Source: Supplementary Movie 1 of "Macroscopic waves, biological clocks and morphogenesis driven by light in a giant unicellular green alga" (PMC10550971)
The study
The authors cut this marine alga, a single multinucleated cell with leaf-like (frond), stem-like (stolon) and root-like parts, into 1-3 cm segments. They let these regenerate under programmed lighting and follow shape and green coverage over weeks.

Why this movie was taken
It is the basic time-lapse of regeneration under 12 h light / 12 h dark (24 h period). It shows three neighbouring wells of a culture dish, each 3 cm x 4 cm, with cut segments in culture medium. Images are ordinary colour camera pictures with no added marker; the green colour comes from chlorophyll in chloroplasts. The same LEDs give light for growth and imaging; 'Dark' is 1/200 of the light level, and camera exposure adjusts automatically. The movie covers about one month; 3 s of playback is 24 h. Images were acquired every 150 s, but the interval between movie frames is not stated. There is no printed clock or scale bar; the handwriting at the top is on the dish.

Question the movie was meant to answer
How do the form and green colour of each segment change over time under a day-night light cycle, and how do the wells compare?

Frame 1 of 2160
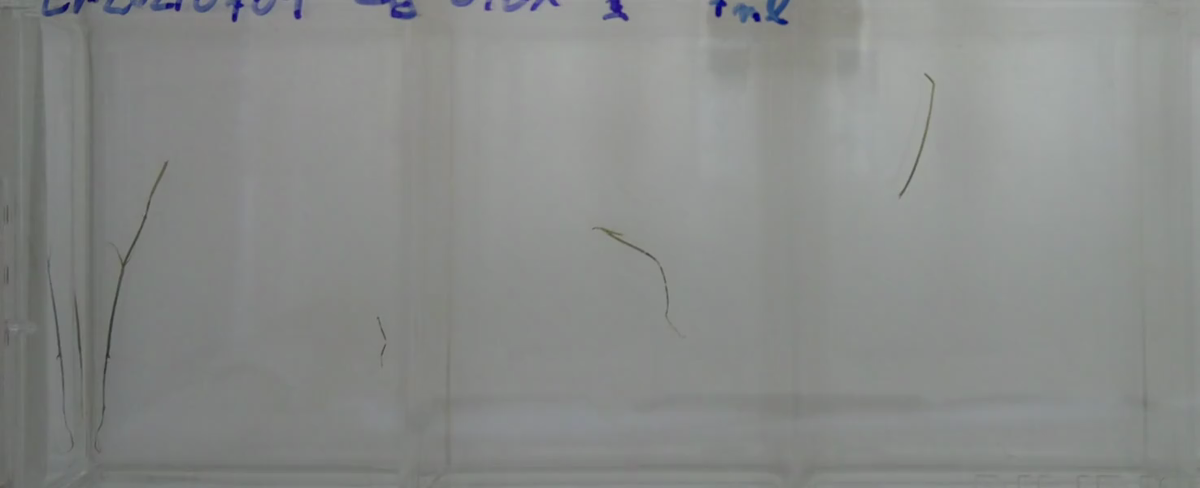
Each segment in these three wells is a piece of one giant cell: a tube of cytoplasm around a vacuole, holding many nuclei and chloroplasts with no cross-walls between them. In Caulerpa generally, a cut threatens to drain the whole cell, so a plug of gelled material seals the wound within minutes and new wall forms behind it. Cytoplasmic streaming along microtubules and actin then redistributes organelles, and the siphon can grow fronds, stolon and rhizoids without dividing into cells. The experiment asks how a fragment rebuilds this body plan, and how its chloroplast coverage follows a 12 h light/12 h dark cycle.

At the start, the segments are thin and stolon-like, with no broad frond blade. The left well holds a long axis with fine side branches at one node, plus small fragments near the opposite wall; the lines beyond the near wall are probably its reflections. The middle segment is bent and tapers to a thin, pale end, perhaps poor in chloroplasts or rhizoid-like. The right one is a smooth, unbranched curve. Their dull olive tone suggests modest chlorophyll per length, though dim light could mute it. Wound sealing is not resolved here, and one frame cannot show whether every piece is alive.

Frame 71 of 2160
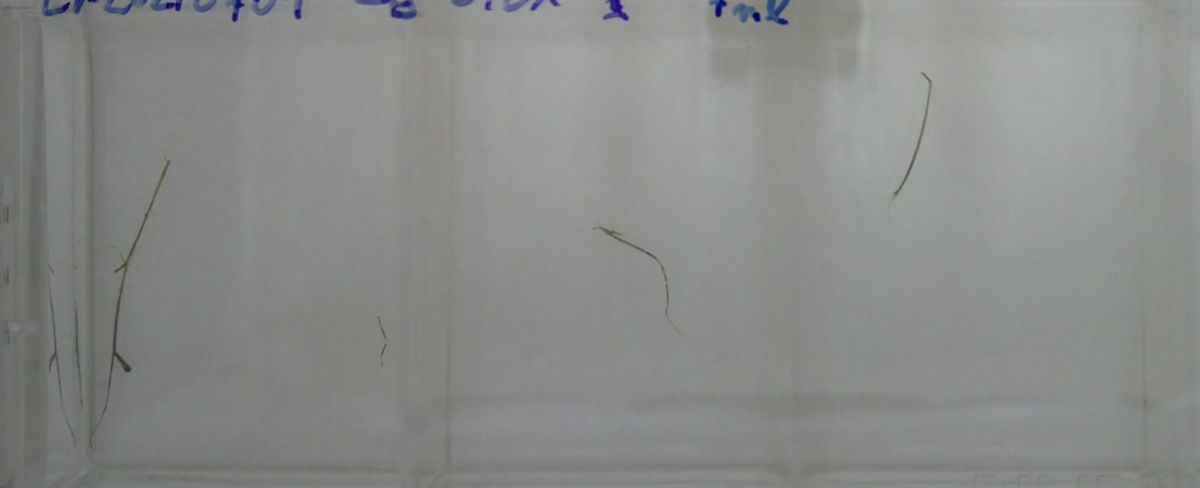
Over this interval, about one day if the movie's 24 h per 3 s holds, the segments begin to regenerate and redistribute their chloroplasts. The left segment grows a side branch low on its axis: a small bud appears early and elongates. The branch then becomes almost invisible within about three hours of the images turning greyer, and starts to refill some four to five hours before they brighten again, ending dark with a broadened tip. It is probably a young frond whose wall persisted while chloroplasts withdrew and later refilled it. A second short shoot emerges at the upper node near the end. The right segment extends a thin, pale process from its lower cut end, perhaps a rhizoid, so that end is alive and sealed; the middle segment's upper end also puts out a first fine process.

Midway, the right segment pales along its upper shaft while its lower part and bent tip darken; the left and middle axes become patchy too. All are regaining a more even green by the end. Pale and dark zones within one tube argue against camera exposure alone. Chloroplasts were probably carried along the shared cytoplasm rather than lost and remade. All three segments therefore shift content inside their axes before any has a mature blade. The small fragments look unchanged.

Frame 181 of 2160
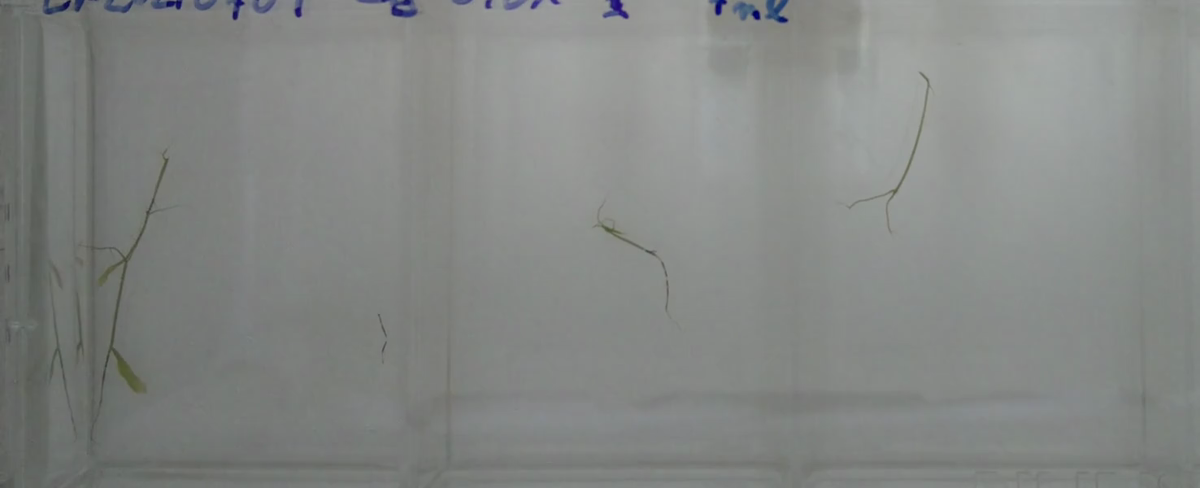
The left segment is building two fronds while repeatedly shifting chloroplasts between them and the parent axis. Its lower frond almost vanishes as the axis darkens, then greens again as the axis lightens. The blade now extends well beyond its former tip, and a second frond expands at the upper node. This exchange, over about one day, strengthens the case for transport through continuous cytoplasm, probably along cytoskeletal tracks, over pigment loss and resynthesis. The frond's dark tip during refilling suggests chloroplasts gather at the growing apex before the blade fills out; by the end, the tip is paling again.

If the greyer images mark darkness, refilling begins before light returns, hinting at an internal timer; the movie alone cannot prove one.

Thin processes, probably rhizoids or young stolons, extend from the left axis and the upper end of the middle segment. The right segment now bears two at its lower end, but neither neighbour has a clear blade. The small fragments show no clear regeneration.

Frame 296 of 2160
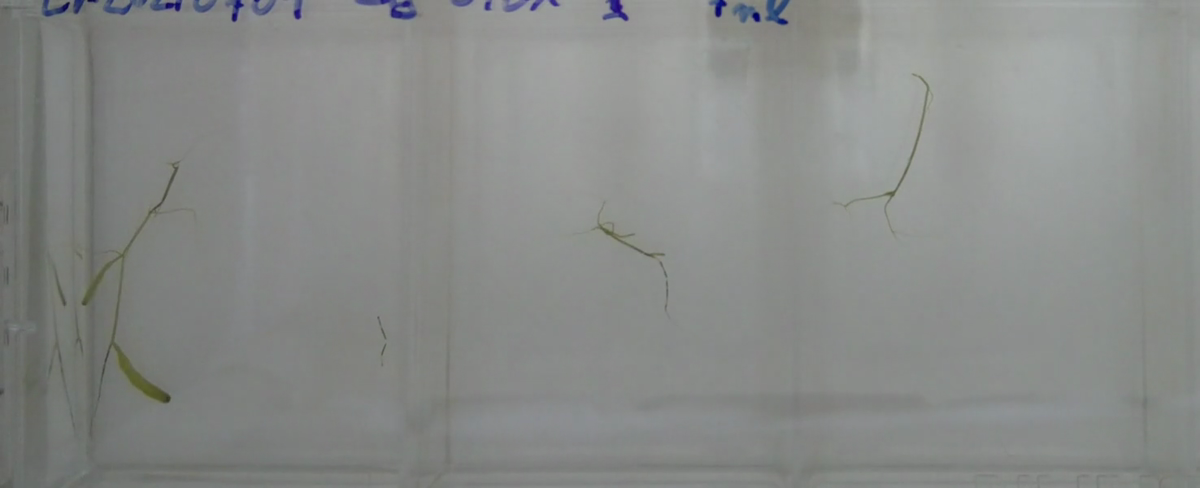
The left segment empties and refills both fronds twice in about 38 hours. Chloroplasts leave both blades together: green fronds become near-transparent outlines within about three hours of each change to the greyer images, while the axis and a slender side process darken. Refilling is more gradual, taking some six to eight hours, and it is well advanced before the images brighten again; the axis pales as the blades green. This reciprocity fits two-way transport through shared cytoplasm, probably on cytoskeletal tracks. The early refilling hints at an internal timer, but a slow light response is not excluded.

Dense dark caps form at the frond apices only after the blades have greened, so the apex is probably not the first place to fill, as I suggested.

The lower frond's tip advances by a similar distance in the 12 hours when the blade is full and in the 12 hours when it is emptied and refilling, so wall extension probably does not need a chloroplast-filled blade. The upper frond ends longer too.

The neighbours' axes pale and regreen on the same schedule. The middle segment adds fine processes at its upper end, but neither it nor the right segment has a clear blade. The lowest limb of the left axis stays dark throughout, perhaps exchanging little; the small fragments still show no regeneration.

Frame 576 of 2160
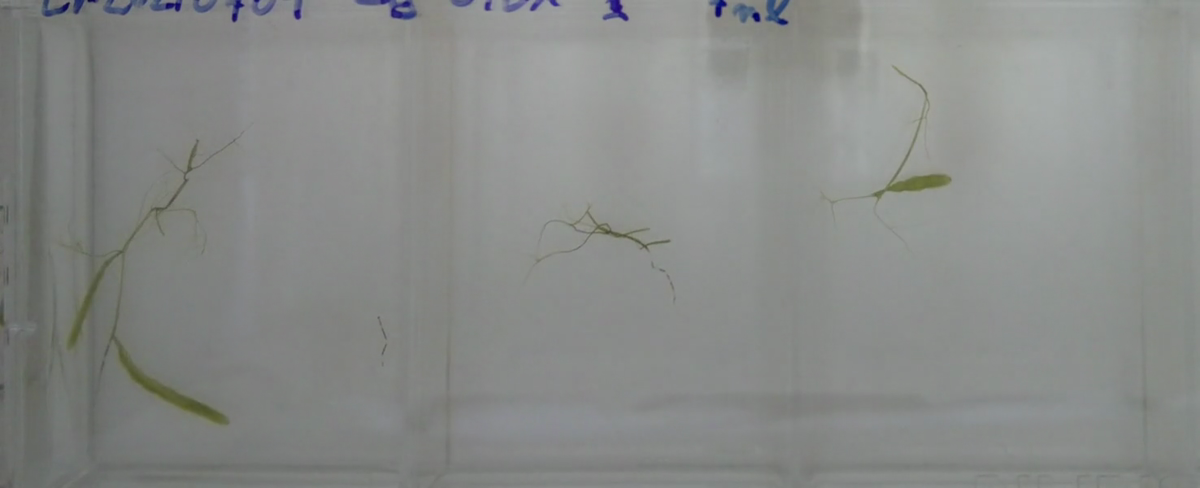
The right segment has now committed to frond building. Over roughly four days a bud at its lower node grew into a broad green blade, and that blade joined the daily chloroplast traffic while still small. In the last day it empties and refills nearly in step with the left segment's two longer fronds. The wells share no cytoplasm, so a common light cue or clocks set by it probably align them.

Direction is clearer now: the left fronds clear from the tip backward, keeping green longest near the base, then refill outward. Meanwhile the axis and branched side processes, probably rhizoids, darken, and they pale again as the blades green. That spatial order favours transport over in-place bleaching and resynthesis; the axis likely serves as the store.

The lower blade keeps lengthening, and a third shoot rises from the upper end of the left axis. The middle segment extends branching processes and short green branches but no broad blade. Its old pale limb breaks into separate dark pieces and sags away from the living part, so that end has probably degenerated. The left axis's lowest limb has also lost visible content outside this cycle, perhaps for the same reason, and the small fragments remain inert.

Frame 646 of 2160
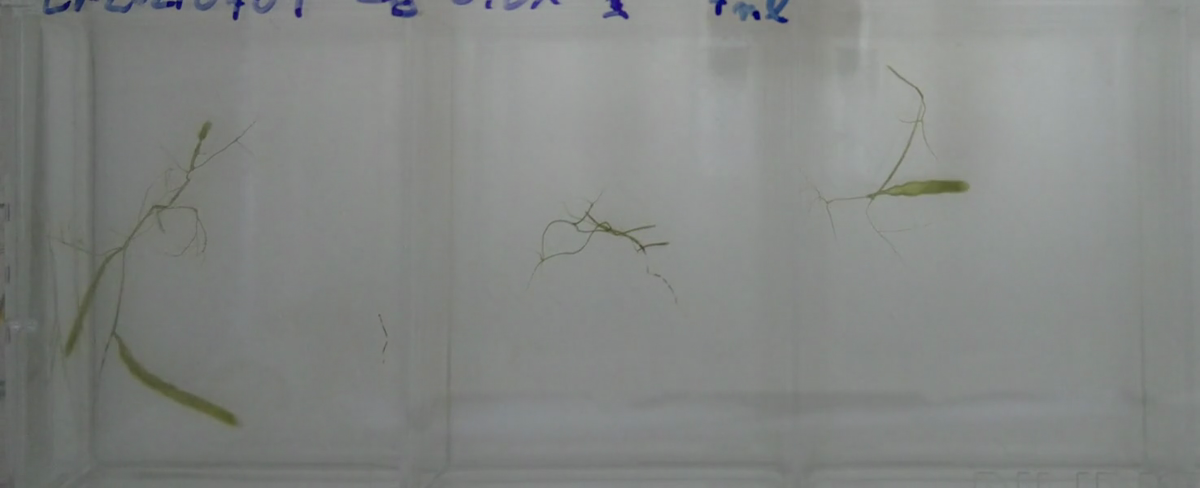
All three segments keep the same daily chloroplast cycle, and the middle one still does so without a broad blade. Its stubby branch ends clear while its fine processes darken, then both reverse, so the rhythm does not require a mature frond.

In the right segment, the node and branching, probably rhizoidal, processes darken while the blade is only slightly paler. The blade then clears from its tip within about four hours, and later refills outward about as fast as the processes fade. The old upper shaft also pales during blade emptying, so I should correct my axis-as-store idea: here the node and thin processes are the likely reservoir. Both directions fit cytoskeletal transport through continuous cytoplasm, though no tracks are visible.

Growth continues through the cycle: the right blade's refilling tip is already beyond its last full-green position. A process below its node has a side branch that shows clearly once filled. The left segment's upper shoot has lengthened and ends in a dark, swollen tip, perhaps another frond forming. The small fragments remain inert.

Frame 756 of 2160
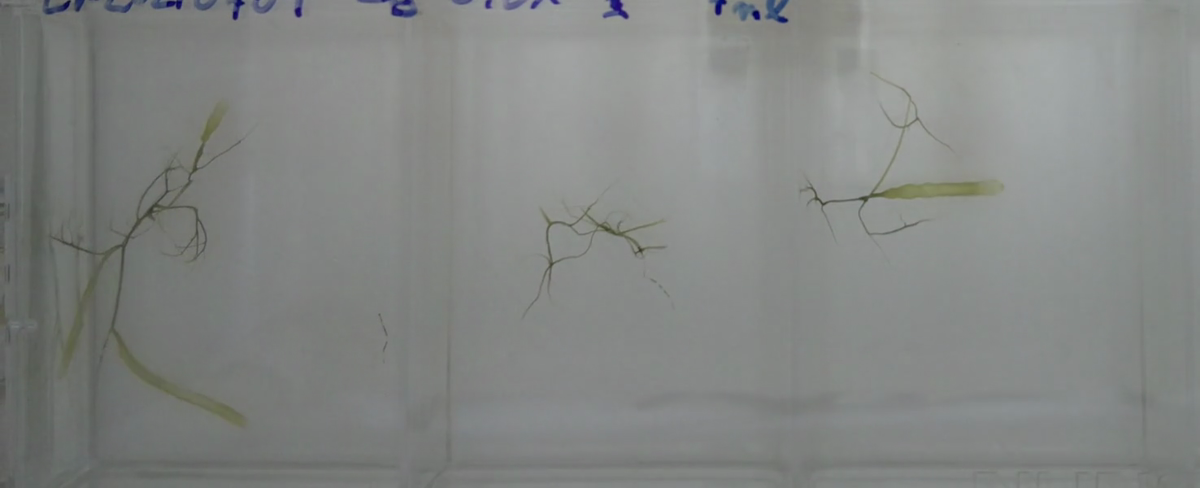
The cells keep growing fronds while chloroplasts make another daily round trip. The right blade ends about a third longer, and its tip advances at a similar pace whether the blade is filled or nearly clear, so wall extension is not tightly tied to local chloroplast density. At the low point only the distal half clears and the base stays green. Refilling takes about six hours, with a dark cap forming at the tip once the blade is green and fading before the next withdrawal.

Organs take opposite roles. The old upper shaft and its end pale with the blade, while that shaft's thin side branches darken with the node and rhizoid-like processes, extending the likely reservoir. This suggests transport directed by organ identity through continuous cytoplasm.

In the left segment, the swollen upper tip has become a small frond that empties and refills with its siblings, supporting my earlier guess, while the longest frond lengthens little, perhaps maturing. The middle segment's processes branch further, one bearing a short greenish tip, perhaps a new shoot.

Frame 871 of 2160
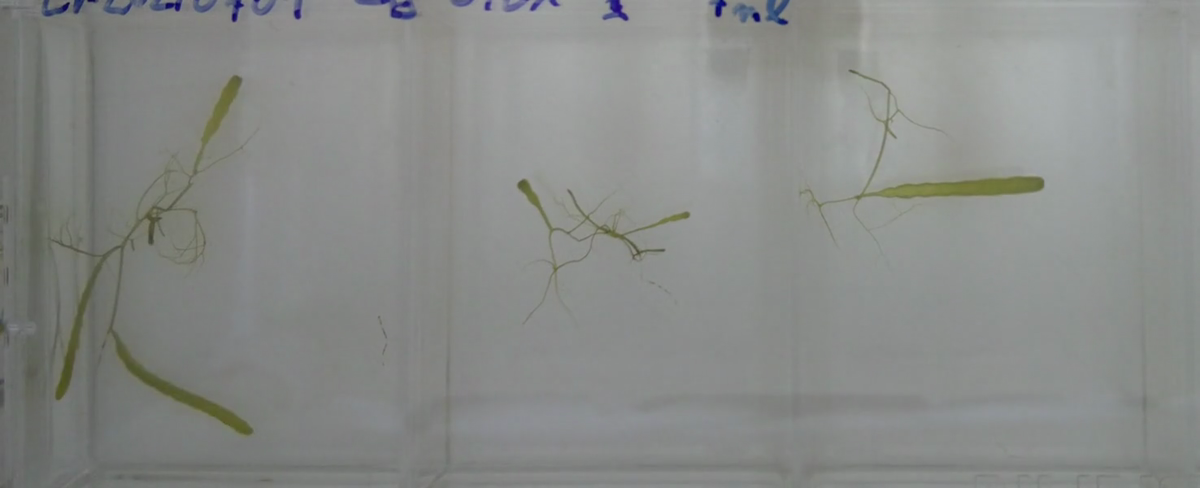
The middle segment now commits to fronds: the shoot at its upper end and another on the opposite side each swell into a small, dark-tipped blade, supporting my earlier guess of a new shoot. All three cells are therefore building photosynthetic organs, at different paces. Short, stout buds also appear on the left axis and at a side-branch junction on the right segment's old shaft, probably new shoots.

The right blade shows that withdrawal has two stages. Over several hours its apical cap fades and the blade pales slightly while the node and thin processes gradually darken. Then, within about three hours, the distal half clears. It stays nearly empty for several hours before a rapid refill carries green to a tip beyond its previous full position. If the greyer images mark darkness, the slow stage precedes lights-off, hinting at anticipation by a clock.

While refilling, dark lengthwise streaks run from the node into the blade, the first hint of the transport lanes I said were not visible, though cytoskeletal tracks themselves remain unresolved.

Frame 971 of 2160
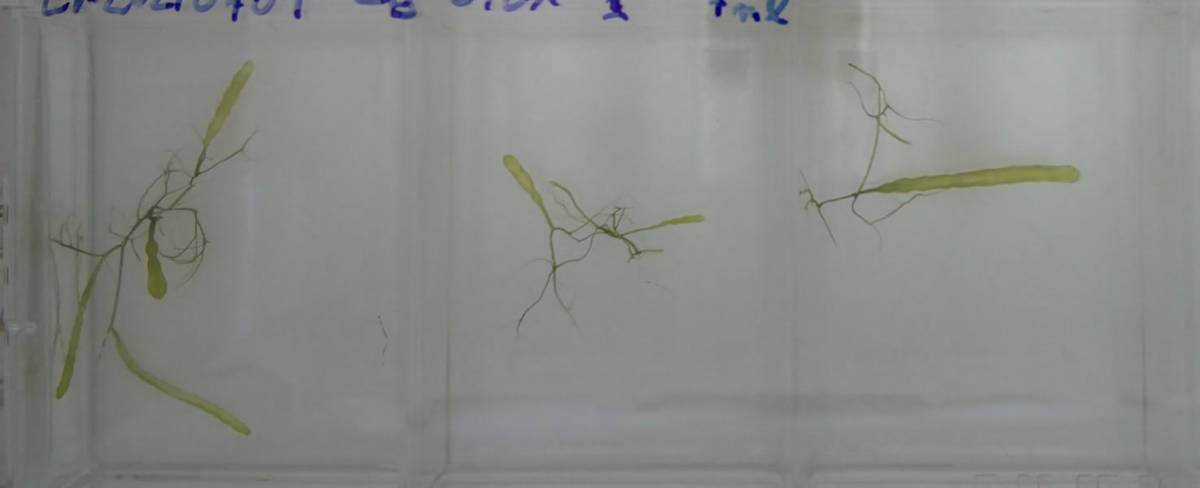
The cells are redirecting growth into new shoots while the daily chloroplast traffic continues. Over about 1.4 days, the stout bud on the left axis lengthens and broadens into a green blade, supporting my guess that it was a shoot. Its two oldest fronds gain almost no length yet still empty and refill, so chloroplast shuttling does not require active elongation. The middle segment's upper frond enlarges, the right blade extends, and the bud on its old shaft becomes a slender shoot that pales and darkens with the blade.

Lengthwise streaks fill the right blade's base while its tip is clearing as well as during early refilling, so they are not specific to refilling as my last note implied. Shared cytoskeletal lanes could carry both directions. Later the distal half greens while the proximal centre is paler, consistent with chloroplasts moving outward from the base.

By the end, thin processes darken and older fronds pale again, but the left segment's new blade stays greener, perhaps because young fronds retain chloroplasts longer.

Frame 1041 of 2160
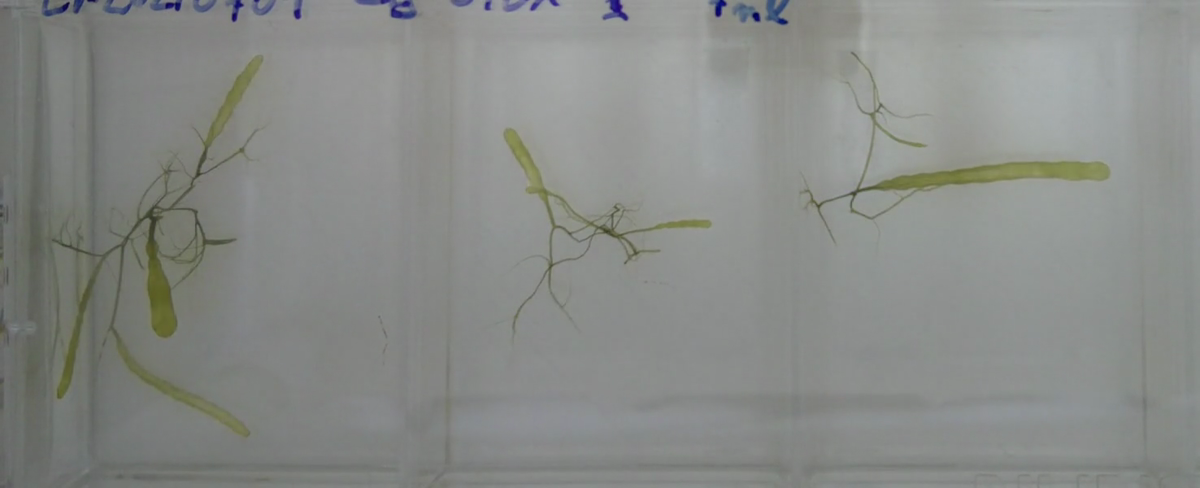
The left cell is putting most of its visible growth into its newest blade, while all three cells complete another chloroplast cycle of about one day. That blade lengthens by roughly half to two-thirds and widens, whereas the two oldest fronds scarcely grow. It advances both when its distal half is nearly empty and after refilling, as the right blade did earlier.

This new blade also empties with its siblings, weakening my guess that young fronds retain chloroplasts longer. The longest old frond instead stays faintly green along most of its length. Outward refilling largely finishes within about four hours, before the images lose their greyer cast; dark apical caps then disperse, and by the end nodes darken as blades pale.

A stout, dark bud emerges on the left cell's looping process and elongates, probably a new shoot. That process may therefore be stolon-like rather than rhizoidal, as I suggested. Perhaps local wall softening and turgor drive outgrowth here, supplied by the shared cytoplasm.

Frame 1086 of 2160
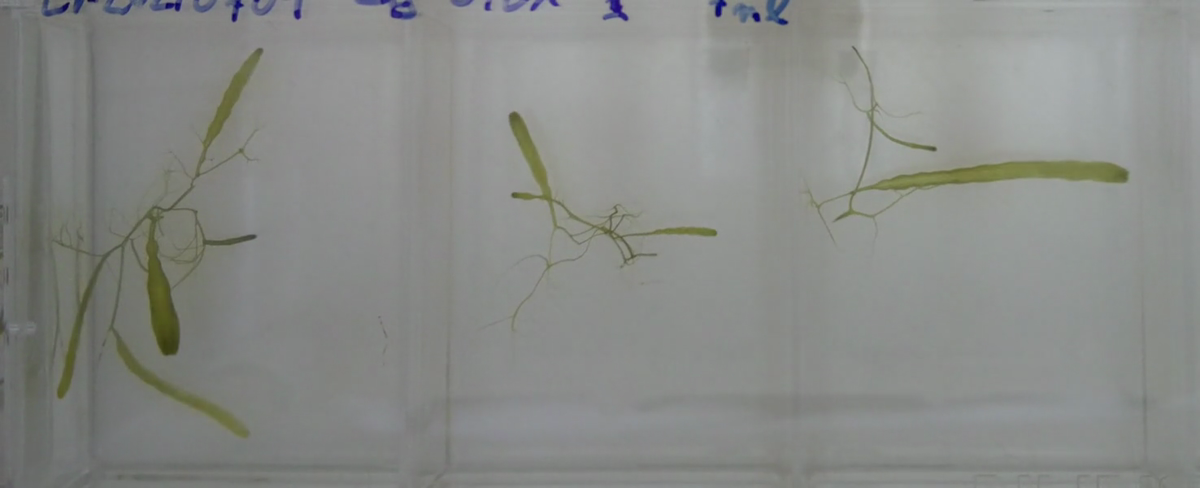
The cells make another daily chloroplast round trip while new shoots join it. In roughly 15 hours, the distal blades clear within about three hours, reach a low point near five, and are largely refilled by about thirteen. As the left cell's node blade empties, its stalk and node turn nearly black, then pale as green spreads outward. This local exchange suggests that chloroplasts pack into the blade's own base, probably limiting travel, as well as into thin processes. Apical caps darken last, once blades are green.

The bud on the left cell's looping process clears and refills with the mature fronds, starting less than a day after it emerged, and ends roughly two-thirds longer. Chloroplast traffic thus seems to be present almost from the start of shoot formation. In the middle cell, a long shoot from the central axis passes across the base of the upper frond and extends beyond it with a dark, slightly swollen tip, so this is a third frond forming on the axis rather than a bud on the frond. A stout stub near the right cell's node may be another shoot. The left node blade, middle frond and right blade also lengthen, while the left cell's oldest fronds barely change.

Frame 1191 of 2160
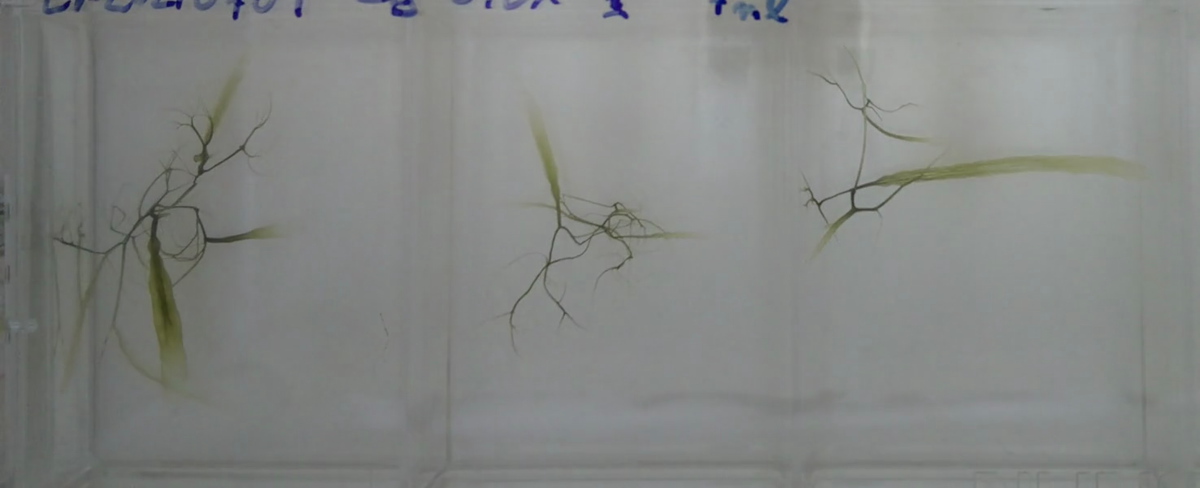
The cells complete about one and a half more chloroplast cycles over roughly 35 hours while feeding new shoots. Withdrawal again runs in two steps: stalks and nodes darken while the blades are still green, then the distal blades clear within about three hours. As it empties, the left cell's large node blade keeps a dark streak along its midline while its margins and tip pale. Chloroplasts probably funnel into a central cytoplasmic lane toward the packed stalk, though cytoskeletal tracks are not resolved. Refilling is largely complete about six hours after it first shows, and dark caps then fade.

The bud on the left cell's looping process nearly doubles in length and becomes a club-shaped blade, confirming it as a frond. The middle cell's crossing shoot widens into a blade, the slender shoot on the right cell's old shaft swells at its tip, and the stub near that cell's node becomes a small green blade that empties with the others, supporting my guess. The left node blade gains roughly 40%, while the older fronds stay static. A small new bud swells on the left cell's upper frond stalk, so fronds can probably initiate from frond bases too.

